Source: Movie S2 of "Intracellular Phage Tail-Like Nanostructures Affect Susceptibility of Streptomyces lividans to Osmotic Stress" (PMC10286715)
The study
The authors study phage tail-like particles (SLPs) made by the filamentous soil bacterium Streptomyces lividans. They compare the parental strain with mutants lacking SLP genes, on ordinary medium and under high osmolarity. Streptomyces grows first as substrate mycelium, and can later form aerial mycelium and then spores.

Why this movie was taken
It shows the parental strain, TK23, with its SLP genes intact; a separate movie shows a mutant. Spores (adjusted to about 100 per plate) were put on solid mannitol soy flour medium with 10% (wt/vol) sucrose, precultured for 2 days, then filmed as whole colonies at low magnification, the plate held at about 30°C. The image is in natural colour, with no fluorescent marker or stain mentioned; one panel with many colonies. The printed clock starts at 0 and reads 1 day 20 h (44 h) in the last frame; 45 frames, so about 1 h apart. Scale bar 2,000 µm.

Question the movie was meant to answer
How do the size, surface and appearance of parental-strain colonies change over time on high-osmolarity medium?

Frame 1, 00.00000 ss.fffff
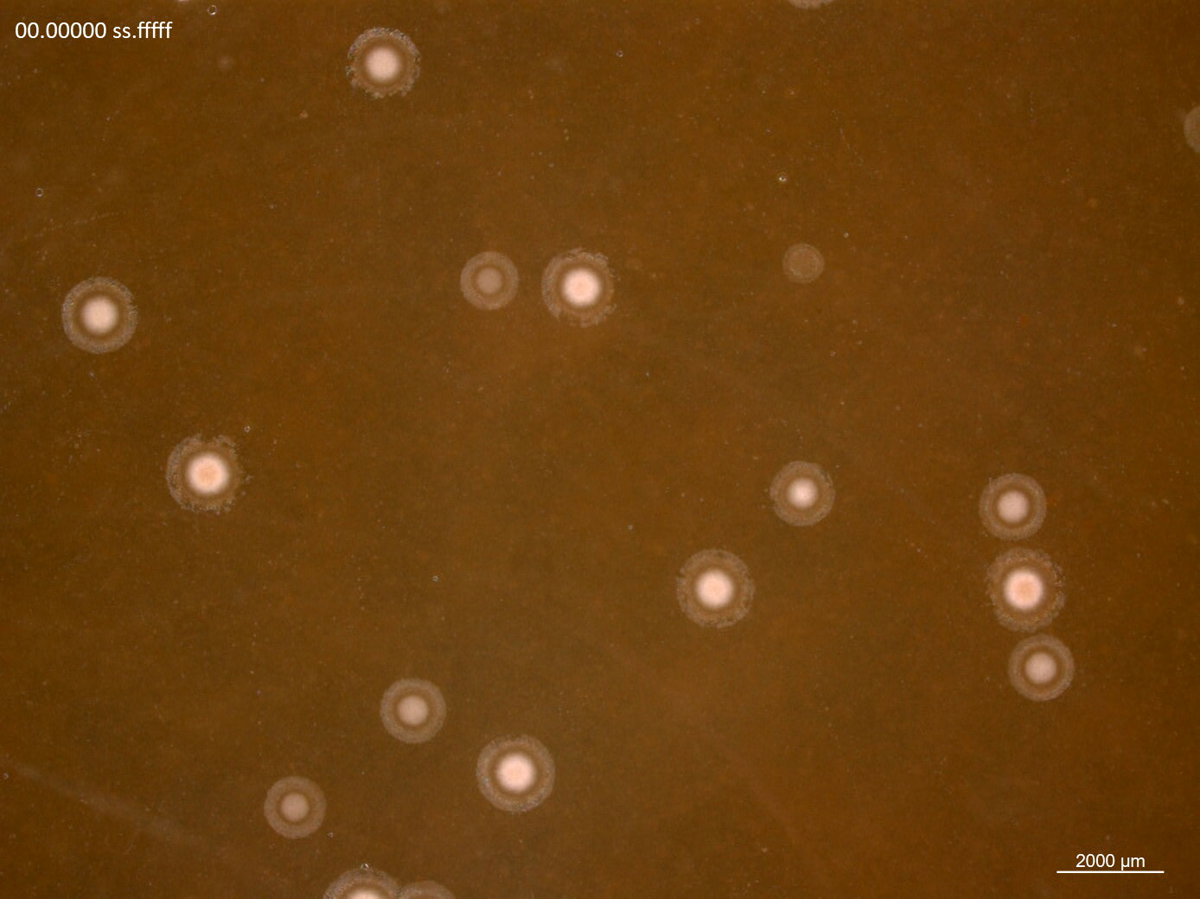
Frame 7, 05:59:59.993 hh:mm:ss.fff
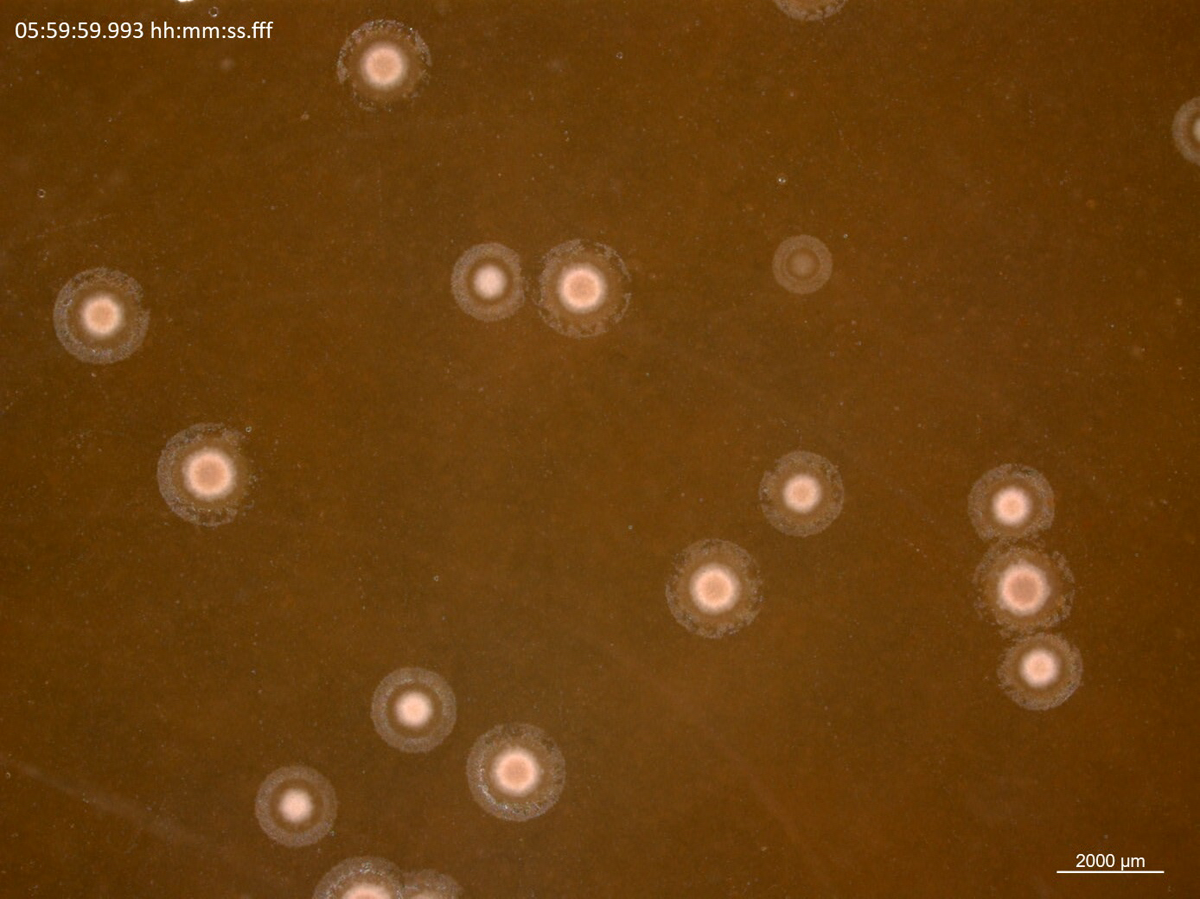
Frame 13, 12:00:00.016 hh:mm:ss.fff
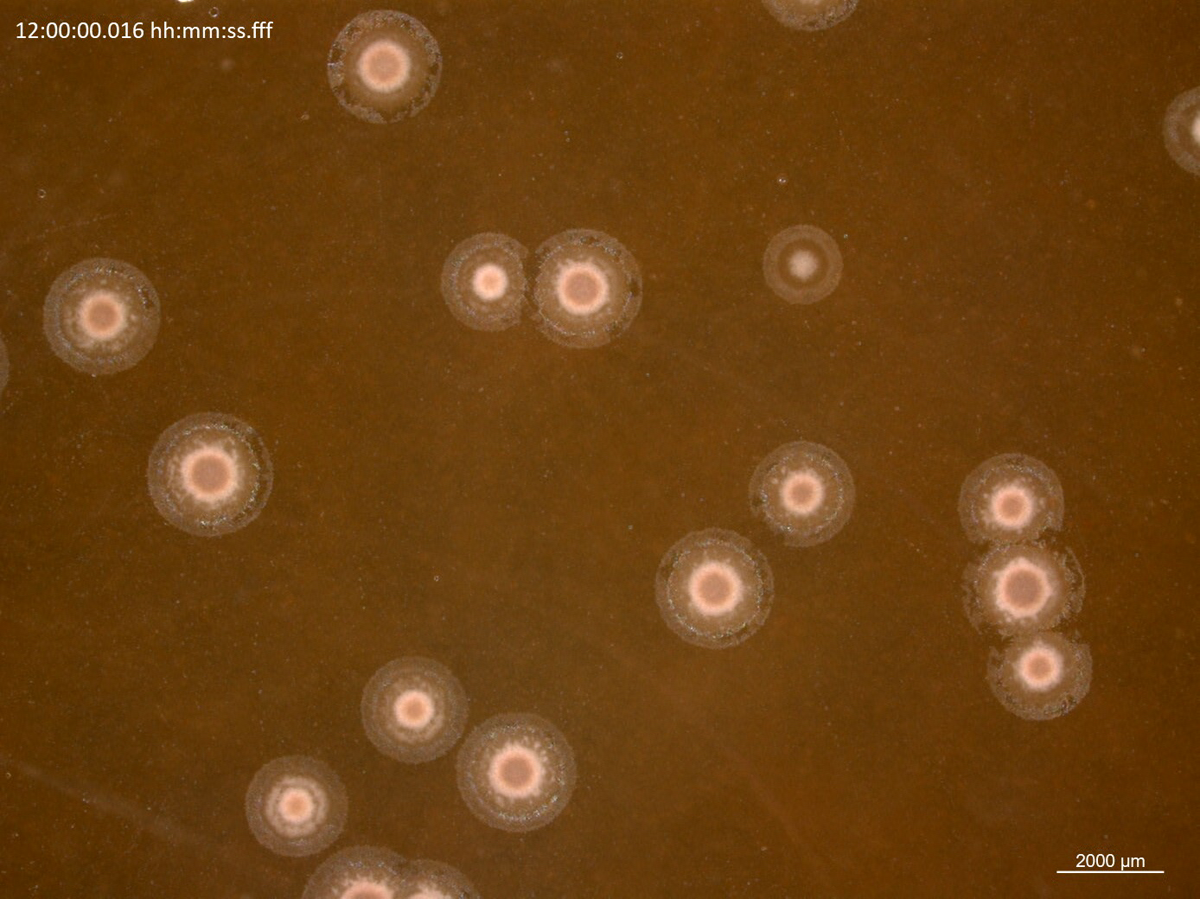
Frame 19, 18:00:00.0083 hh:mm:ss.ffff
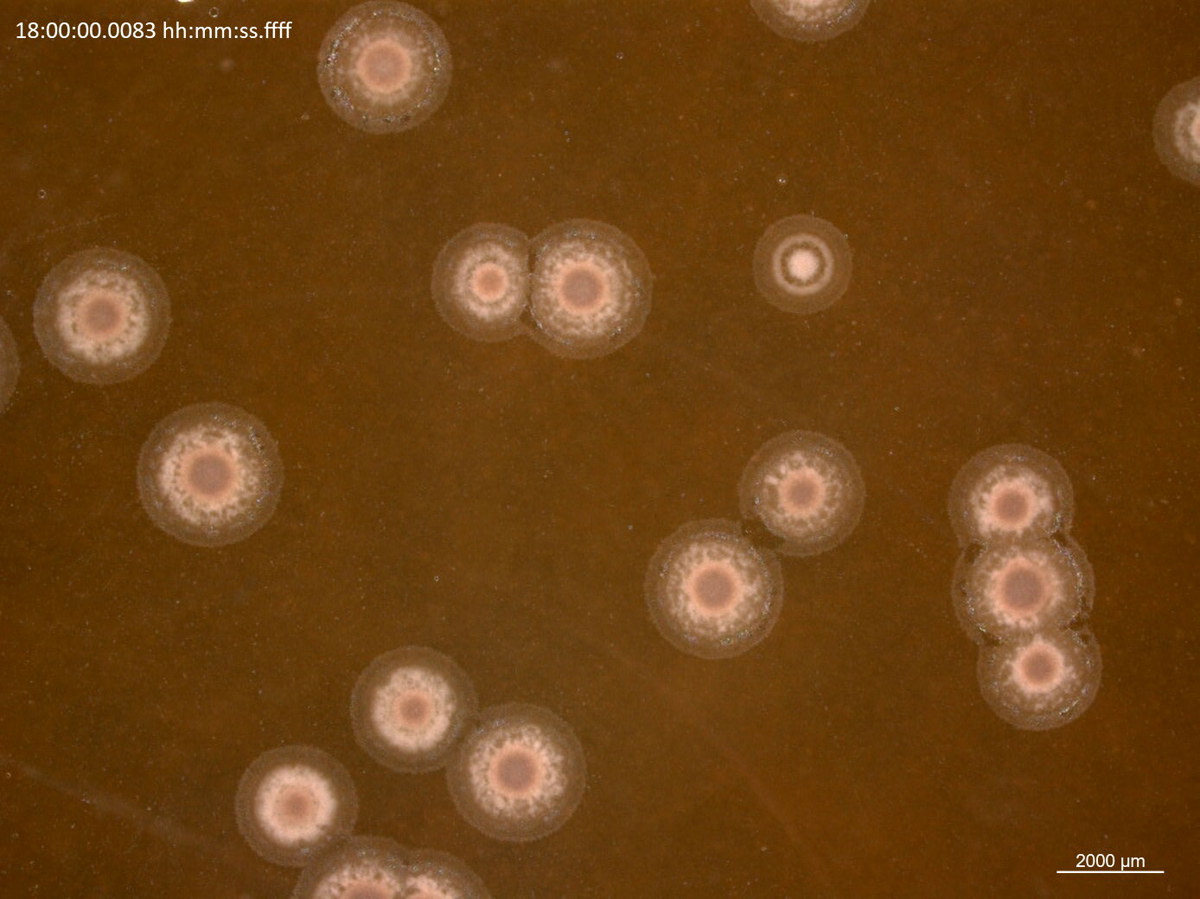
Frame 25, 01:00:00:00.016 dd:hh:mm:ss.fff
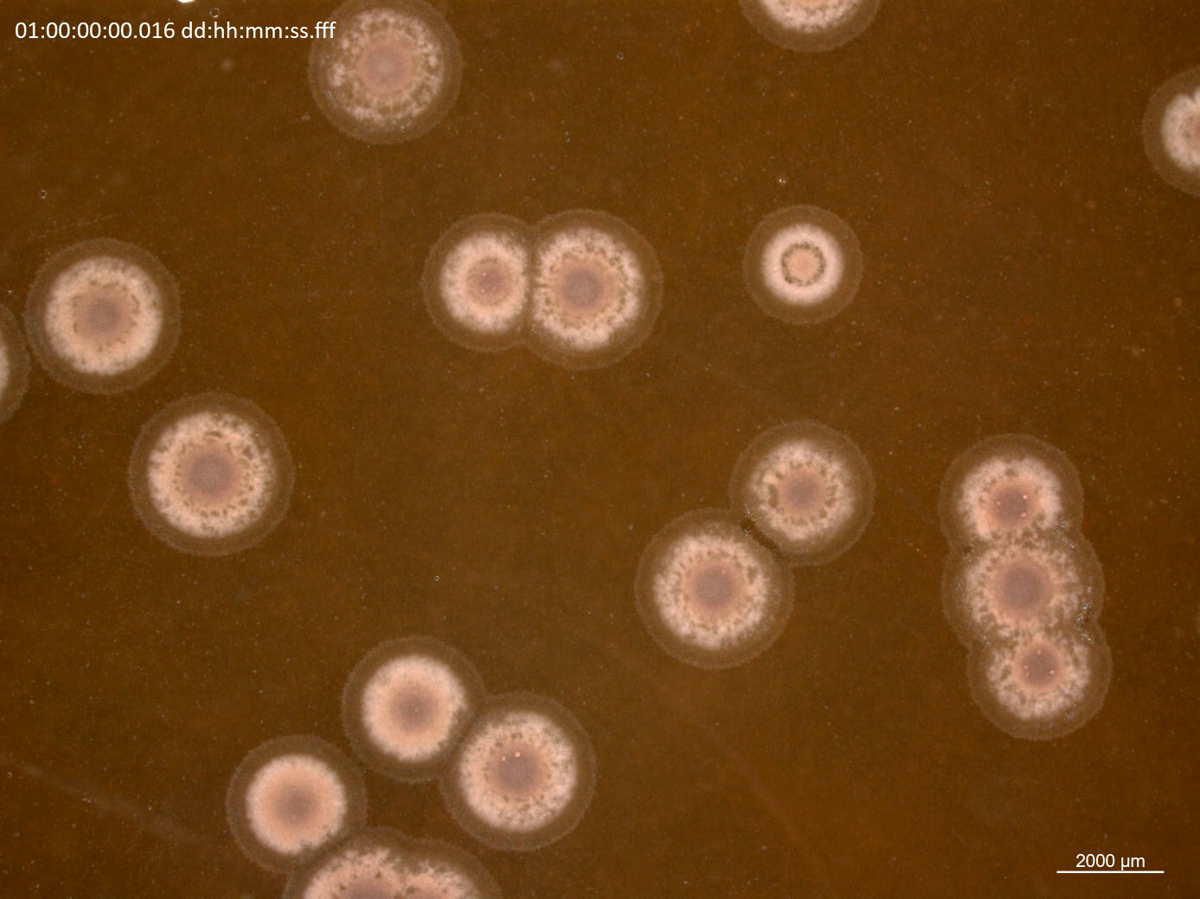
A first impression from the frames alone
Core whitening follows colony age, but the outer mat ring starts almost together across the plate. Seen: dense pale cores form in order of colony size. Large colonies have one at 0 h, while the smallest gains one only at about 12-16 h. The detached outer ring or patches then appear in nearly all colonies within roughly 12-18 h. The core-to-ring delay is therefore over 12 h in large colonies but only a few hours in the smallest. If rims always advanced at about 30 µm per hour, the starting sizes imply founding times about 10 h apart. Inference: the core may follow local age or density, while the outer mat answers a plate-wide cue such as drying, gas exchange, a temperature or light change on moving the plate, medium depletion or a diffusible signal. This qualifies my notes' single-lag explanation.

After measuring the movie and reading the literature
Outer colony ring is not plate-synchronised
In 12 measurable Streptomyces colonies on one plate, the second white ring began anywhere from about 10 to 23 hours into filming, and in 8 to 10 of the 12 its start was better predicted by how long ago the colony edge had passed that spot than by the clock, although the cause is untested.

Streptomyces lividans colonies here whiten in two steps, a dense core and later an outer ring or patchy mat. That order is seen, and cores roughly follow colony size. The question was whether the outer ring answers a plate-wide cue.

No one perturbed the plate, so cause is untested. I could only compare predictors of onset in the 12 of 14 colonies with clean rim tracks.

The stated timing is too narrow. Rings start at 10-23 h, not 12-18 h. The smallest colony's core appears at about 8-10 h and its ring roughly 9 h after, not a few hours. A truly detached front occurs in only 6 of 12 at the middle threshold.

Part of the reader's idea survives. Clock time predicts ring onset better than whole-colony age in 8-9 of 12 colonies. The finding's stated refutation is therefore not met overall, though among the four small colonies age is the tighter measure. Most cores predate the film, so the comparison of core and ring spreads cannot be run.

Local age, the time since the rim passed, does better still: better than clock in 10, 8 and 9 of 12 at three thresholds, SD 1.2-1.9 against 3.2-3.4 h. Shuffling rims between colonies destroys this. Six colonies of nearly equal founding start rings over more than 9 h, but within 0.9-2.8 h of local age. Some of this is built in, because the front runs behind its own rim.

The evidence against a purely local clock is plain. At 680-940 um, onset shifts only 0.39-0.65 h per hour of rim arrival at the two higher thresholds, and at one radius local age wins in only 6 of 12. Without the youngest colony and one crowded colony the slopes mostly rise. The lag shortens outward from 15-20 h to 12-14 h. A shared or size-linked influence of modest weight is therefore plausible. At fixed radius local and founding age cannot be told apart.

In the mutant film, core comes first in 6 of 6 colonies, a detached ring in 1 of 6, and a patchy jump at 31-34 h in 6 of 6. Similar founding times prevent a clock test.

The source paper shows endpoint colonies and delayed mutant aerial growth, not this timing. S. coelicolor colonies with a central patch, bald ring and secondary ring are published (PMC8262882). What remains new is the lag measurement on one plate. I commit about 60% to mainly local age, 25% to comparable local and shared control and 10% to a single plate cue.

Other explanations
1. One plate-wide cue sets ring onset: about 10%. For: beats founding age in 8-9 of 12; no clear dependence on founding time (slope -0.04 to -0.23, p 0.4-0.9); local age loses to clock in 2-4 of 12, in different colonies at different thresholds. Against: 10-23 h spread; 9 h spread at equal founding; a shared cue predicts slope 0 at fixed radius, but the measured range is 0.39-1.04.
2. Local age and a shared cue of comparable weight: about 25%. For: mid-radius slopes significantly below 1 and above 0. Clock time and colony size rise together, so the shared part may be size. Weaker without F and J: at 943 um slope 0.80-1.14.
3. Imaging artefact: under 5%. Against: checks. Glittering specks may bias outer-zone thresholds.
4. Neighbours: may distort B, C, E, H, J, K and others but not isolated F. Dropping E, H, J, K leaves local SD 0.9-1.2 h against clock 2.6-3.0 h, local better in 6, 6, 5 of 8.

The finder's own refutation test: ring aligning better with colony age than clock is not met across the 12. In D, F, L, N age SD is smaller (1.8-2.3 h against 2.7-4.8 h), and F's ring lags N's by 6.4-7.0 h, but F's age at ring is 4 h below D and L at 3.0x. Its second arm (spread as wide as cores) cannot be run: most cores predate the film.

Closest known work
Nearest: PMC8262882 (opened). S. coelicolor on R2YE, filmed after 48 h: central white aerial patch, bald ring, then secondary aerial ring by 24 h, with outward waves of developmental expression. It notes colonies at different life-cycle stages on one plate and selects young ones. Stirred liquid below, which reduces gradients, removes aerial hyphae. Same: core, gap, ring, outward front. Differs: species, medium; the passages read do not compare clock with local age. Left as new: the lag figures and cross-colony comparison in S. lividans on sucrose medium. 
PMC1249576 (opened): S. antibioticus islands and growth waves in surface cultures; not single-colony timing. 
PMC10286715: source, opened. 
PMC3610822: search abstract only.

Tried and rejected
- First rim fits failed in touching or irregular colonies; a check re-tracked, and A and M were excluded (12 of 14 kept). 
- Local-minimum ring finding caught the pale halo at 2.0x, so the slope minimum was used; it marks a stall or jump, not always a detached ring. 
- Ring time depends on method: at 2.5x the onset range is 8.9-19.9 h at the stall and 5.5-19.9 h with the outward minimum. 
- A single trigger at filming start: mycelium laid at 0 h has lags of 14.5-21 h in the usable fits. 
- The mutant's late jump differs from parental timing by over 10 h, but strain is confounded. 
- My earlier reading that the clock idea is unsupported was too strong; clock beats founding age in most colonies.

